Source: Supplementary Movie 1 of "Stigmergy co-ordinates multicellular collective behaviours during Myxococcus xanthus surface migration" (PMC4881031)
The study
The authors culture the soil bacterium M. xanthus sandwiched between a glass coverslip and nutrient medium solidified with gellan gum (an interstitial assay), and examine how cells move and organise there. The species has two motility systems: gliding, and twitching driven by type IV pili.

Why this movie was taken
It is the low-magnification overview comparing strains in this assay. Three panels, labelled top left: left, wild-type (DK1622, both systems); middle, G+T− (ΔpilA, gliding only); right, G−T+ (ΔaglU, twitching only). Each shows part of an interstitial colony including its leading edge. Phase contrast, no fluorescent marker or stain described. Interstitial cultures were grown at 30 °C, for 24 h according to the methods. One frame every 60 s for about 4 h; clock at lower left of the first panel (h:min:s). Scale bars 200 µm.

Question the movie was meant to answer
How are the cells arranged in each strain's colony, does that arrangement or the colony edge change over 4 h, and do the strains differ?

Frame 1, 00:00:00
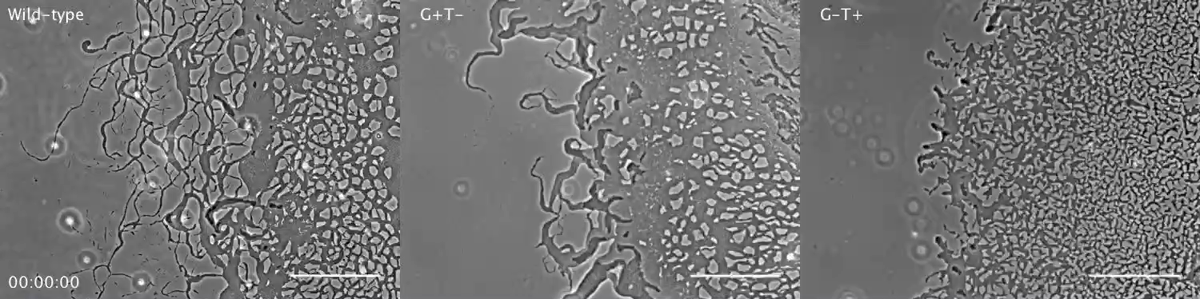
Myxococcus xanthus cells are spreading as a thin colony between glass and gellan-solidified medium, which lets their motility machines shape the whole population. From other work, gliding uses Agl–Glt complexes that grip the surface along the cell body, while twitching uses polar type IV pili that extend, attach to the surface, matrix or neighbouring cells, and retract. Cells also lay down slime that others tend to follow, and reverse by swapping their poles. Deleting pilA removes the pilus fibre and aglU disables gliding, so the strains test what each engine contributes to colony architecture and spread.

After about a day of culture, each strain is already organised differently. Wild-type cells occupy a broad fringe of slender, branching, interconnected trails; behind it, they form confluent lanes around paler islands that I read as largely cell-free medium. Gliding-only cells also send out trails, but these are thicker, fewer and less interconnected. Twitching-only cells keep a compact front with short, stubby protrusions, backed by a finely divided texture whose gaps are much smaller. Long trails therefore accompany gliding, and fine meshing at the edge probably needs both systems. A single frame cannot show whether these trails are advancing or carrying traffic.

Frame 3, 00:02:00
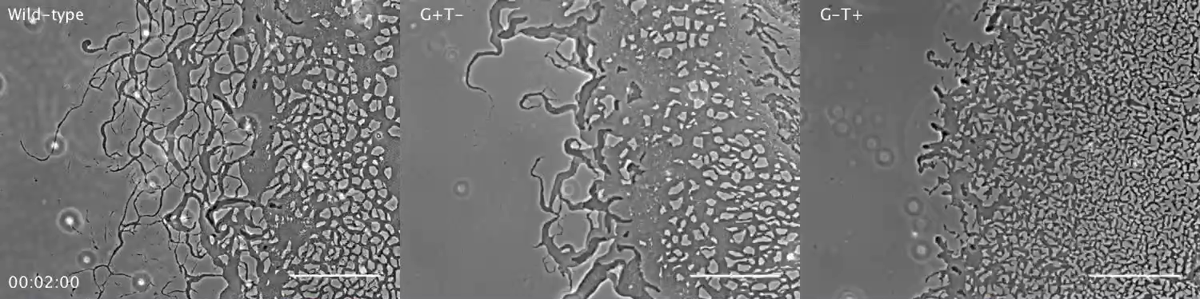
Over two minutes, all three strains keep their architecture: the same wild-type trails, thick gliding-only trails and stubby twitching-only protrusions remain, with no clear advance of any edge. That fits the cells' pace. In other work, gliding cells cover only about 4 µm per minute and reverse regularly (PMC2230681), so net displacement should be very small against a 200 µm bar.

The least settled place is the wild-type confluent patch behind the trail fringe, where tiny gaps differ from minute to minute while the larger neighbouring islands keep their outlines. Cells there are probably shuffling past one another, briefly opening and closing spaces, while the lanes around the big islands hold their course.

Ahead of the wild-type trails lie scattered short rods, many about 10 µm long or less, so probably one cell or a pair that has left the network. Inside lanes and trails cells are not resolved, so traffic there remains unproven; a stable outline could hold either moving or resting cells.

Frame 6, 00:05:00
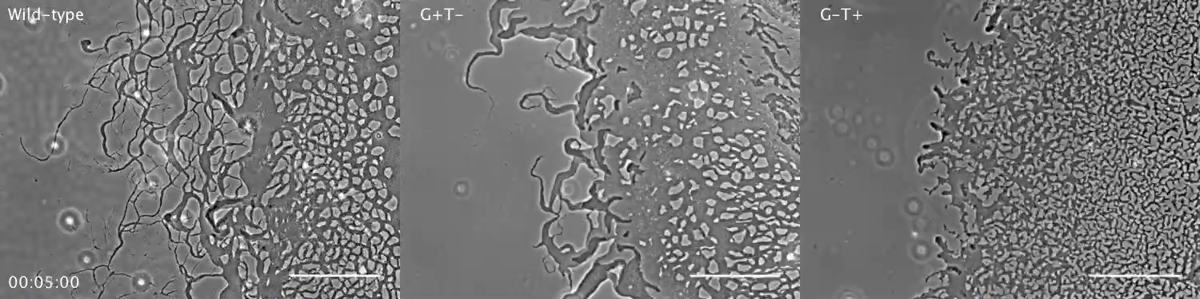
Cells within the wild-type confluent band keep rearranging locally while the network around them holds. A small dense patch, a few cell lengths long, persists for two minutes and has largely faded by 00:05:00; smaller dark spots nearby also disappear, and the tiny pale gaps are again redrawn. In phase contrast, darker patches probably mark cells stacked on the monolayer, so their loss suggests that cells rejoined the layer or dispersed. A slight local focus change could contribute, but the sharp surrounding lanes argue against a general one.

By contrast, the elongated dense bundle at a neighbouring lane junction stays put, as do the larger islands. Short, fine strands inside some islands change slightly, perhaps single cells or small files leaving the lanes, though this is near the resolution limit.

Twitching-only cells also reorganise, but behind their front rather than at it: in the fine mesh some 50 to 200 µm back, strands and gaps are redrawn while the blunt protrusions keep their shape. Cells there may be tugging on neighbours with their pili. Gliding-only trails and most islands stay unchanged, apart from specks in their confluent band. No strain's edge clearly advances.

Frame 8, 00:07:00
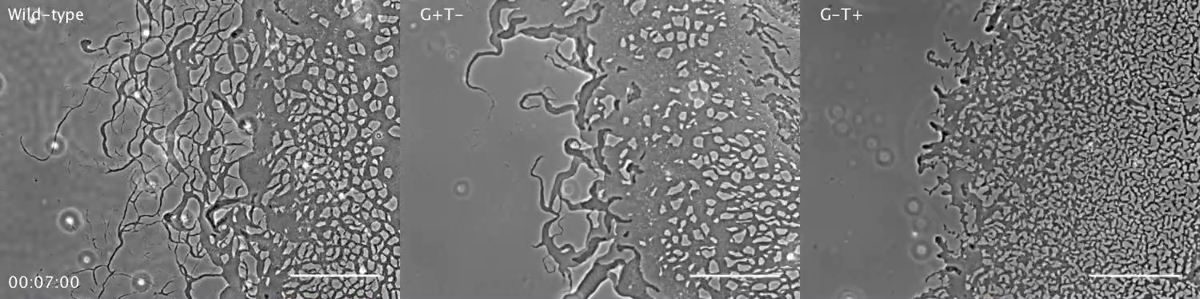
Wild-type cells are remodelling the fine parts of their network while its main trails stay fixed. In the large islands between trails, short thin strands change length and position from minute to minute. Small cross-connections between neighbouring lanes are also redrawn, whereas the thick lanes and their junctions keep their course. Judged against the bar, many of these strands are roughly 10 to 20 µm long, a few times the known cell length of about 5 µm (PMC2230681), so most are probably small files of cells and the shortest may be single cells.

Such files probably leave a lane, then retreat by reversing or rejoin a neighbour. This would let the population probe open surface without disturbing routes already held by many cells and, presumably, slime. The tiny gaps in the confluent band also keep shifting.

Twitching-only cells continue to redraw their fine mesh behind the front, whereas their protrusions and the gliding-only trails hold. Short-term turnover thus occurs in both strains that have pili, though only the wild type has long trails to send files from. No strain's edge clearly advances, and whether these changes add up to new trails is still open.

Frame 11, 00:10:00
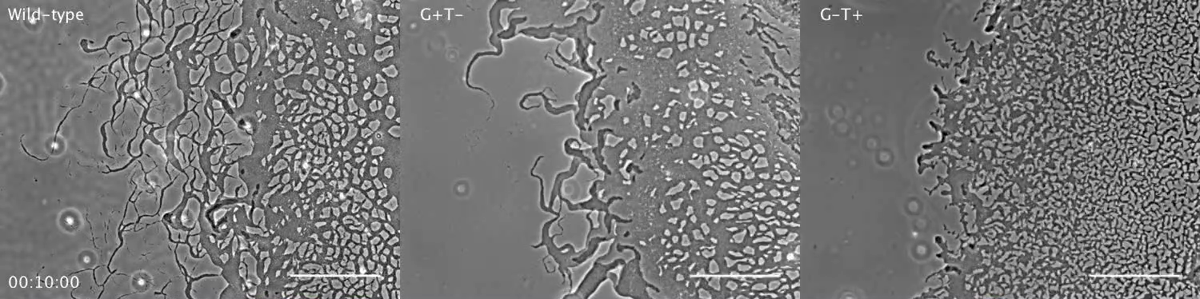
Wild-type cells in the confluent band form small dense patches again, so the patch lost by 00:05:00 looks like one turn of a recurring process. One patch in the upper band darkens by 00:08:00 and persists as a more compact spot to 00:10:00; another appears lower down at 00:09:00 and is still there a minute later. Each is only about 10 to 15 µm across, so probably a few cells briefly riding over the monolayer, perhaps where crowded cells meet or stop. Nothing here suggests fruiting-body-scale aggregation.

In the same band, cells close in on some tiny gaps while a neighbouring cluster of gaps widens. Such two-way change suggests jostling rather than steady filling by growth. Lanes around the large islands keep their course, and the elongated dense bundle stays put.

By now the twitching-only mesh behind the front has changed as much as the wild-type mesh has since the start, with many gaps split, joined or reshaped. Deeper twitching-only mesh, and the gliding-only trails, stay fixed. Pili therefore accompany rapid rearrangement of packed cells here even when gliding is absent. No strain's edge clearly advances.

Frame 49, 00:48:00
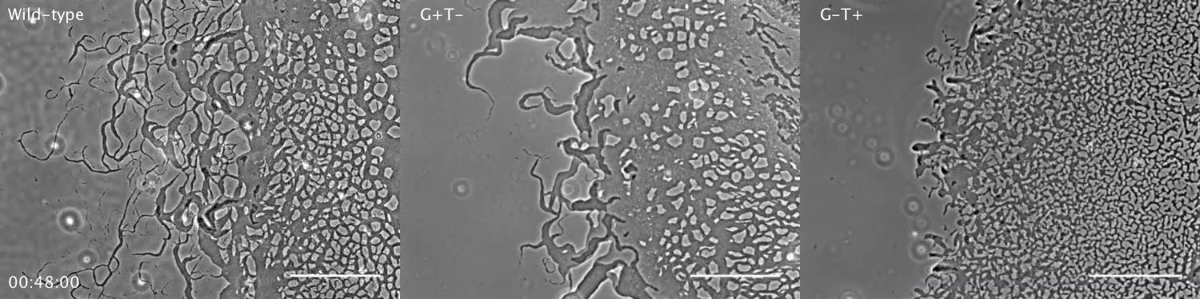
Wild-type cells have extended their lane-and-island network forward into the confluent band, so the minute-scale jostling now adds up to lasting reorganisation. Where cells formed a nearly continuous sheet at 00:10:00, many small, often slanted islands now separate them, and the band is narrower. Deeper in, several large islands keep their shapes and neighbours, so the network probably settles with distance behind the front. Cells leaving the sheet or packing more tightly into aligned lanes could both open gaps; growth alone should fill them.

Ahead, wild-type cells also push trails over empty ground: one grows about 80 µm outward, near 2 µm per minute, which is within single-cell gliding speed allowing for reversals. Another extends by 00:30:00, then loses its connection and breaks into short detached groups by 00:48:00. Trails are thus laid and abandoned within the hour.

Gliding-only cells reshape a hooked trail and draw out a side branch but keep their main trails. Twitching-only cells remodel their blunt protrusions, with darker, probably multilayered tips, and rewire nearly all the mesh behind; their front creeps about 10 µm outward. That fits pilus retraction pulling neighbours together as groups.

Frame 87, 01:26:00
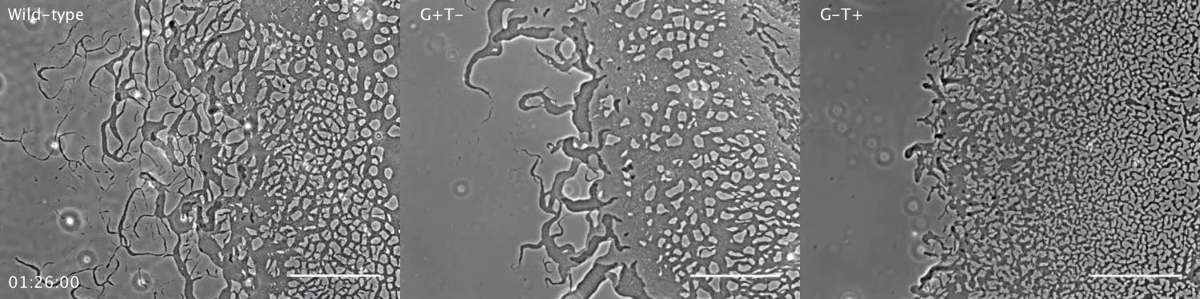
Wild-type cells are now building new routes at the colony edge. Thin trails reach ground that was empty at 00:48:00, several tens of micrometres farther out, and one has left the field by about 01:00:00, while some thicker trails behind them have thinned or been rerouted. The foremost trails advance unevenly, but behind them the lane-and-island network as a whole also moves outward, by roughly 50 µm. Just ahead of the confluent band, files of cells have divided a large island into smaller ones by about 01:16:00, and those lanes last. At least some fine strands therefore do become lasting paths, probably as later cells follow slime or neighbours. The band still changes back and forth, smooth around 01:16:00 and then broken by small gaps.

Gliding-only cells keep the course of their hooked and main trails but thicken them; the hooked trail widens from about 7 to 10 µm, so cells are feeding into established paths rather than cutting new ones. Twitching-only cells reshape their stubby protrusions, one reaching perhaps 20 µm farther, as the whole front creeps several micrometres and its mesh opens closer to the edge. Pilus-driven clustering could produce both changes.

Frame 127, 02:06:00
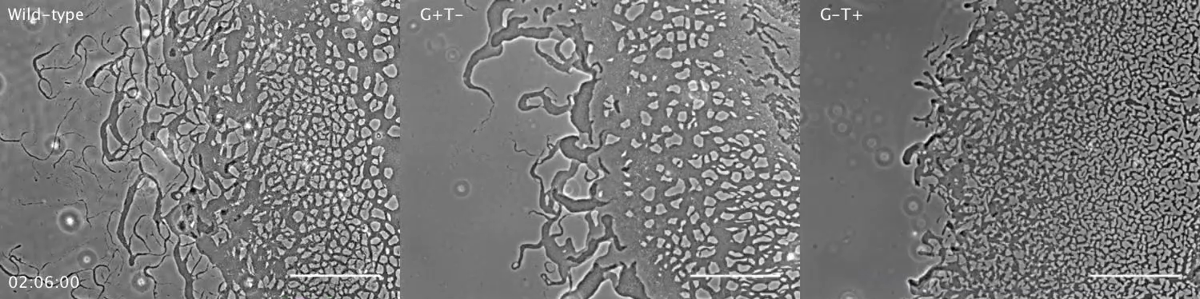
Wild-type cells are subdividing the network just behind the confluent band. Where islands of mixed size lay at 01:26:00, files of cells now separate smaller, more numerous ones, mostly by 01:56:00. Short strands still enter and leave individual islands afterward, but the finer mesh persists and its leading side lies some 35 µm farther out. Repeated excursions along shared slime or neighbours probably turn some crossings into lanes. The largest islands, deepest in, change less, so settling with depth holds only there. Elsewhere cells do the reverse: they fill part of a large island with sheet, carrying shifting dark, probably stacked patches, and leave small pale specks.

At the wild-type edge, some outlying trails thin or reroute while one nearer trail thickens, suggesting that traffic is redistributed among paths there even as the network behind moves up.

Gliding-only cells keep the course of their trails and most islands while thickening them: the hooked trail is now about 14 µm wide, and a blunt mass beside the main trail has filled out. Twitching-only cells reshape their blunt protrusions into darker, club-like groups and their front creeps only about 5 µm, again consistent with pilus-driven clustering.

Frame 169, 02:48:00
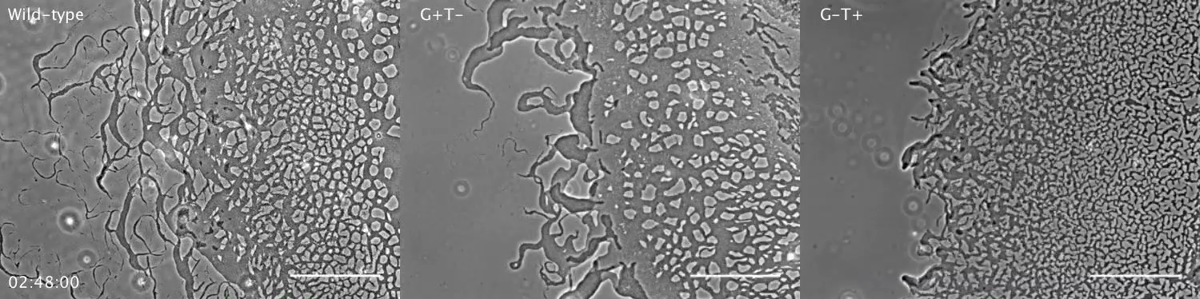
Wild-type cells are still pushing the lane-and-island network forward, by roughly 25 µm since 02:06:00. More slanted islands now break up sheet that was nearly continuous then, so lanes are forming there as cells align or leave. Behind it, in the finely divided zone, cells keep drawing and erasing crossings. Some islands end up stacked like ladder rungs between longer lanes, while the largest, deepest islands hold their places. The overall mesh is therefore steadier than its individual links, probably because departing and arriving files roughly balance. Dark, probably stacked spots still come and go in the remaining sheet.

At the wild-type edge, cells drive a thick-tipped trail about 80 µm across open ground until it joins an outlying loop, at about 2 µm per minute. Nearby, part of a thick loop thins while a dark, pointed trail grows from its end. Moving groups therefore both redistribute along old paths and open new ones.

Gliding-only cells keep their main trails and most islands; a short squiggle of cells lies just ahead of them without a visible connection. Twitching-only cells gather into thicker, darker blunt tips, their front creeping about 5 µm, while the mesh behind stays fine but is continually rewired.

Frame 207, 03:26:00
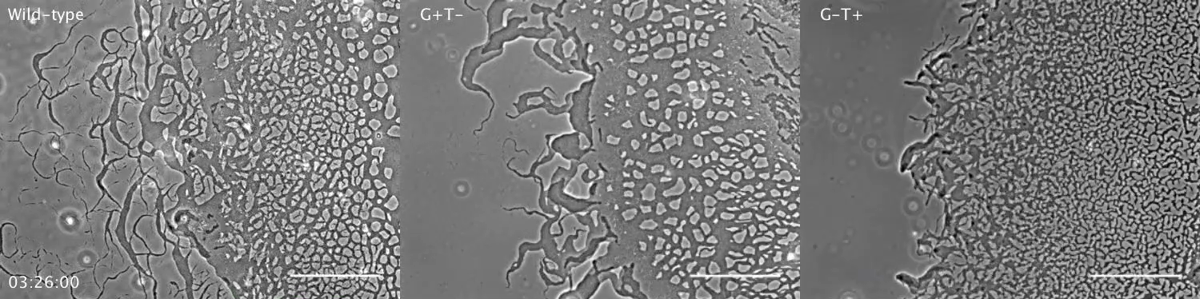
Wild-type cells are both dividing and rejoining islands, so lane-making is reversible well after a crossing forms. In the finely divided zone, files of cells had cut up one large island by about 03:16:00. By 03:20:00 the neighbouring pieces have merged into one kidney-shaped opening, with a short strand still reaching into it. Cells leaving a lane faster than others replace them would produce such a merger; slime may remain to guide later files, but cannot be seen here. The deeper mesh keeps its general spacing, supporting turnover of links within a steadier network, whose leading side has paused over this interval. Small dark, probably stacked patches still dot the remaining sheet.

At the wild-type edge, cells now form a rounded loop among the outer trails, and additional thin trails appear far ahead.

Gliding-only cells reshape a blunt side trail into a thinner, outward-pointing tip, and another thin side trail grows about 45 µm outward, while their thick trails and most islands persist. Around 03:07:00 a thin file briefly bridges toward the squiggle of cells ahead of the colony, so that group is not beyond reach. Twitching-only cells rearrange their dark, club-like groups and keep rewiring the mesh close behind them, so its fineness persists though its individual links do not; deeper mesh hardly changes.

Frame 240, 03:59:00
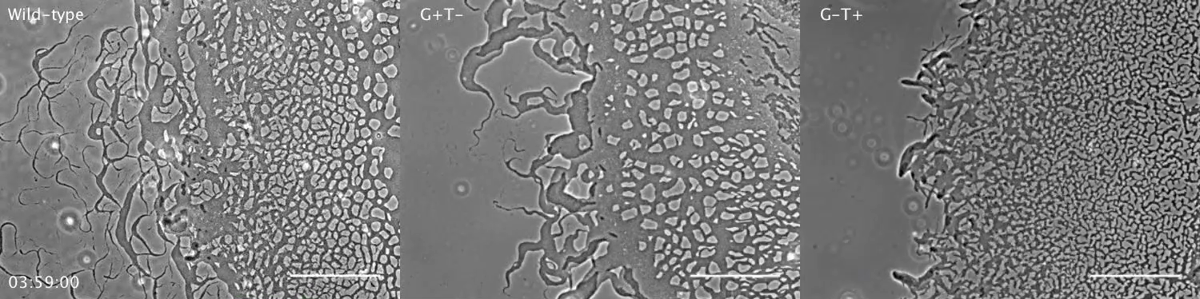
Wild-type cells can switch a patch of network back to continuous sheet within minutes. Inside the confluent band, small islands still separated the cells at 03:52:00; by 03:56:00 they had closed over a wedge some 50 µm or more across, which remains filled at 03:59:00 apart from specks. The same patch had filled around 03:43:00 and reopened by 03:50:00, so it toggles rather than matures. Growth is far too slow for this, and a single wave of gliding cells would probably be too slow as well, so cells bordering each gap probably moved in together. Toward the lower band, cells did the opposite, breaking sheet present at 03:26:00 into slanted islands by 03:49:00. Files also redrew the strands in one rounded island into a three-armed junction. An elongated dense bundle has broken into compact, probably stacked clumps.

Gliding-only cells extend a thin side trail a further 20 µm, while their thick trails hold. Twitching-only cells keep their blunt groups, with the nearby mesh still rewiring.

Slow steps have added up over four hours: the wild-type network lies well over 100 µm farther out, the twitching-only front about 40 µm along its whole length, and the gliding-only edge has moved mainly by thickening and side branches. Rapid closing and reopening of sheet appears only with both motility systems.

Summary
*Myxococcus xanthus* cells build colony-scale patterns by moving as groups through trails, lanes and sheets. Gliding, pili and probably shared slime set the routes. At 00:00:00 wild-type cells form branching trails, a confluent band and a lane-and-island network. Gliding-only cells form thick trails and twitching-only cells a compact front with fine mesh. Within ten minutes wild-type files redraw small links while thicker lanes hold, and twitching-only cells redraw the mesh behind their front just as much; gliding-only trails barely change. By 00:48:00 the wild-type network extends into the confluent band and trails have grown up to 80 µm over empty ground; by 02:06:00 cells have subdivided many islands behind. The kymograph agrees: one broad stretch of wild-type sheet breaks into narrower, lasting bands by about 01:40. Cells can also reverse this, closing a wedge of islands between 03:52:00 and 03:56:00 that had closed and reopened once before.

Comparing the ends shows that small steps add up. The leading side of the wild-type island network lies roughly 150 to 200 µm farther out at 03:59:00, and its outer trails about 100 µm or more, some having left the field. The twitching-only front creeps about 40 µm along its whole length, fastest in the first hour. The gliding-only edge advances unevenly, averaging about 60 µm through side branches and thickening, while its farthest trail moves only about 10 µm.

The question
The movie answers arrangement clearly and edge change in part. From 00:00:00, wild-type cells form slender, interconnected trails backed by islands, gliding-only cells thick, sparser trails and larger islands, and twitching-only cells blunt protrusions and the finest mesh. These signatures persist at 03:59:00, so the strains differ. All three change. Wild-type cells extend, abandon and rewire trails (00:48:00, 02:48:00, 03:59:00). Gliding-only cells keep their routes and thicken them, one from about 6 to 14 µm, while islands near the edge become larger. Twitching-only cells build darker, club-like groups and continually rewire the mesh close behind a slowly advancing front. All strains settle deeper in the colony. With one field per strain, and cells resolved only where they lie alone, the movie cannot give representative spreading rates or show the mechanism.

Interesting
1. Wild-type cells close many small islands almost together (03:52:00 to 03:56:00). Rapid switching between mesh and sheet recurs in wild type but is not found in either mutant, although twitching-only mesh turns over steadily. Neighbours could share a local trigger, such as coordinated reversals or a changing fluid film; the switching shows no regular period. I am confident of the closure, not its cause. High-magnification tracking of sparsely labelled cells, including a non-reversing *frz* mutant, would test it.

2. Mesh spacing depends on the motility engine: twitching-only cells keep the smallest gaps, newly formed wild-type network becomes finer with time, and gliding-only islands near the edge grow larger. Pilus-based cohesion may set spacing. I am confident of the difference, less so of the reason, because *pilA* mutants also lack exopolysaccharide (PMC4319316). Matrix staining, density-matched colonies and a pilus-retraction (*pilT*) mutant, which keeps exopolysaccharide (PMC4319316), could separate these.

3. Short groups lie apparently detached ahead of the wild-type network, and one ahead of gliding-only cells, at 02:48:00. Some wild-type groups are remnants: a trail broke from its network and fragmented between 00:30:00 and 00:48:00. The gliding-only group was briefly approached by a thin file near 03:07:00, so cells may follow a shared path, through slime or perhaps a furrow in the gellan, as twitching *Pseudomonas* forges (PMC5253354). Tracking labelled cells alongside slime staining and surface profiling would tell.

